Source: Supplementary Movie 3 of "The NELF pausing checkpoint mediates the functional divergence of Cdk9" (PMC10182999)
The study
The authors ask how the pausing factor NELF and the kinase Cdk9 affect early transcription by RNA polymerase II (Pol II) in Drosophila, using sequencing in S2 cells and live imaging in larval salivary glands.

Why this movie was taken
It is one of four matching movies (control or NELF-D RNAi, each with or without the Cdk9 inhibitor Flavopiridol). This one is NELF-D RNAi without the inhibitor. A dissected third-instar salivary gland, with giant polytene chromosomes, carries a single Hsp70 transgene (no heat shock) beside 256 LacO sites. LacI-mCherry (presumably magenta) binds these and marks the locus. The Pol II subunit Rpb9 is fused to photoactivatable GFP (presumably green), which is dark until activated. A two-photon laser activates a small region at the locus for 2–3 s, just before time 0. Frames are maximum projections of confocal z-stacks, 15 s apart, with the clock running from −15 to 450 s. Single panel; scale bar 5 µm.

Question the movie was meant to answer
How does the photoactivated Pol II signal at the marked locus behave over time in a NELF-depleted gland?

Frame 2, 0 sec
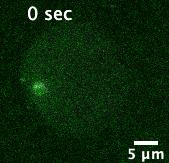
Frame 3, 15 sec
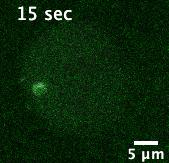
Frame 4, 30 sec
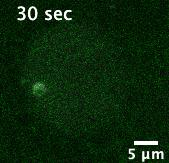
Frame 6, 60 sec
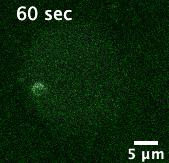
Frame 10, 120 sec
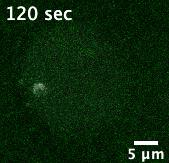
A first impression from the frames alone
Activated Pol II leaves in two phases: an early partial loss, then a large remnant that hardly declines. Frames: Rpb9-paGFP at the locus loses roughly 30% over the first 90–120 s. It then declines ever more slowly, to a little under half at 450 s. Per my notes, the matching control nucleus starts more slowly (about 90% left at 60 s) but falls to about a quarter. The NELF-depleted nucleus therefore shows both a faster start and a larger tail, not a uniformly faster or slower decay. Knowledge: NELF stabilises the promoter-proximal pause, so simple loss of the pause predicts faster emptying overall. Inference: without full NELF, the polymerases may split into a fraction that soon terminates or elongates and a fraction trapped at another slow step, perhaps further downstream or backtracked. Incomplete knockdown in different chromatid copies would not easily explain a tail larger than the control's. Only one nucleus per condition was compared and bleaching was not corrected.

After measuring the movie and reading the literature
NELF-depleted locus keeps a larger fraction of polymerase
In one fly gland nucleus short of the pausing factor NELF, light-marked RNA polymerase left one gene quickly at first and then slowly, keeping a larger share than the one control nucleus; the paper already plots this larger share as an average, and why the polymerase stays is untested.

What cannot be settled comes first. Whether the leftover polymerase is trapped, rebound or residual background was not tested by the authors and cannot be tested from these files: there is one NELF-depleted nucleus without inhibitor, one control, no rebinding test and no polymerase position at this gene.

What is seen. In the NELF-depleted nucleus 71% of activated polymerase remains at 60 s, 59% at 120 s and 40% at 435 s; two exponentials fit much better than one. The control keeps 86%, 73% and 24% and needs only one. The paper's bleach constant does not remove the two phases or the order of the tails. The first reader's observation therefore stands for this pair of nuclei.

I first thought display clipping slowed the control's start. The test went against me: clipping the NELF movie to the same extent changes its 60 s value by only 0.01. Across the paper's loci, though, the faster start is only a trend: 0.67 in 14 NELF loci against 0.74 in 10 controls at 1 min, p about 0.09, dots read by eye.

The remnant is green signal, not mCherry leak. It lies on the LacI crescent, while signal outside the crescent falls faster. Some early loss is probably polymerase beside the gene, but the crescent itself also shows two phases.

The larger tail is plotted in Fig. 6f, near 0.44 against 0.29, and this movie is the locus nearest the mean. The text does not discuss it. By eye, about 6 of 14 NELF loci and 0 of 10 controls end above 0.5, but 2 of 14 NELF loci end below 0.2.

Two readings remain. NELF loci start dim, most of the high-ending ones are dim, and a residue would be magnified by normalising; I put this ordinary mixture at about 50%. Against it, a shared residue would have to make up about 20 of 24 tail units to equalise the movies, inhibitor-treated NELF loci start as dim but end lower, and the next brightest NELF loci keep about half. A real slower class, about 35%, fits the second pause seen by PRO-seq in S2 cells, but elongation there appears normal when Cdk9 works.

Nearest known work is the source itself; PMC11482795 (opened) shows partial downstream recovery of polymerase after NELF-B loss in mouse cells, not residence time. Plotting tail against starting brightness from the Source Data is the cheapest next test; triptolide would test rebinding.

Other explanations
A. A real slower Pol II class at the locus without NELF (second pause, backtracking or other), about 35%. For: tail survives bleach correction, sits on the crescent, needs an implausibly large residue to remove; about 6 of 14 against 0 of 10 loci end above 0.5; PRO-seq in S2 cells shows a shift to a second pause. Against: authors find normal elongation without NELF when Cdk9 works; noisy, mostly dim traces; 2 of 14 end below 0.2; mechanism untested.
B. Residual NELF (under 30% remains) holds normally paused Pol II in some chromatid copies, about 7%. Against: the tail exceeds the control's. Untested.
C. Imaging artefact, about 8%: focus gain could prop up the green, since red rises about 1.5-fold, though mCherry recovery after two-photon bleaching would do the same. mCherry leak is contradicted.
D. Control clipping causes the difference in starting speed: tested, not supported.
Faster start as a NELF effect: true of this pair of nuclei; in the plotted loci only a trend. At 1 min the mean is 0.67 (14 NELF) against 0.74 (10 control), Mann-Whitney p = 0.095; at matched starting brightness 0.65 (6) against 0.76 (6), p = 0.065 (dots read by eye).

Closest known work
Nearest: PMC10182999 (source, opened). Same: larger mean NELF RNAi -FP tail, Fig. 6f, 14 against 10 loci; also a PRO-seq shift to a second pause near the +1 nucleosome, the first reader's suggested mechanism. Left as new: only the remark that the tail is higher, the two-phase fit in one nucleus and the on/off-crescent difference; none discussed in the text. PMC11482795 (opened, keyword passages): NELF-B degradation in mouse ES cells lowers Pol II at the pause, with partial recovery there or further downstream; population sequencing, not residence at one locus. PMC11974822 (abstract only): model in which most paused Pol II terminate. The earlier Hsp70 photoactivation study (reference 58 of the source) was not returned by checks, so it was not read. Seven searches in all returned no other live measurement of Pol II residence after NELF loss.

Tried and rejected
My first draft said the control's slow start was mainly display clipping; forcing equal clipping on the NELF movie did not reproduce it (60 s 0.71 to 0.72), so that claim is withdrawn. First tracking locked on the scale bar in both +FP movies and was redone. Subtracting 0.6 x red makes the NELF tail vanish (-0.02); this assumes mCherry leak, which the pre-activation frame does not show, though that frame is clipped in magenta and compressed. Fixed upper and lower halves of the spot decay oppositely (0.10 and 0.70) because the spot drifts. mCherry masks in the +FP movies go out of register, so on/off-crescent values are used only without FP. Brightness bins gave mixed signs. A dim-start bias at 1 min was not seen within NELF loci (Spearman -0.21, p = 0.48).

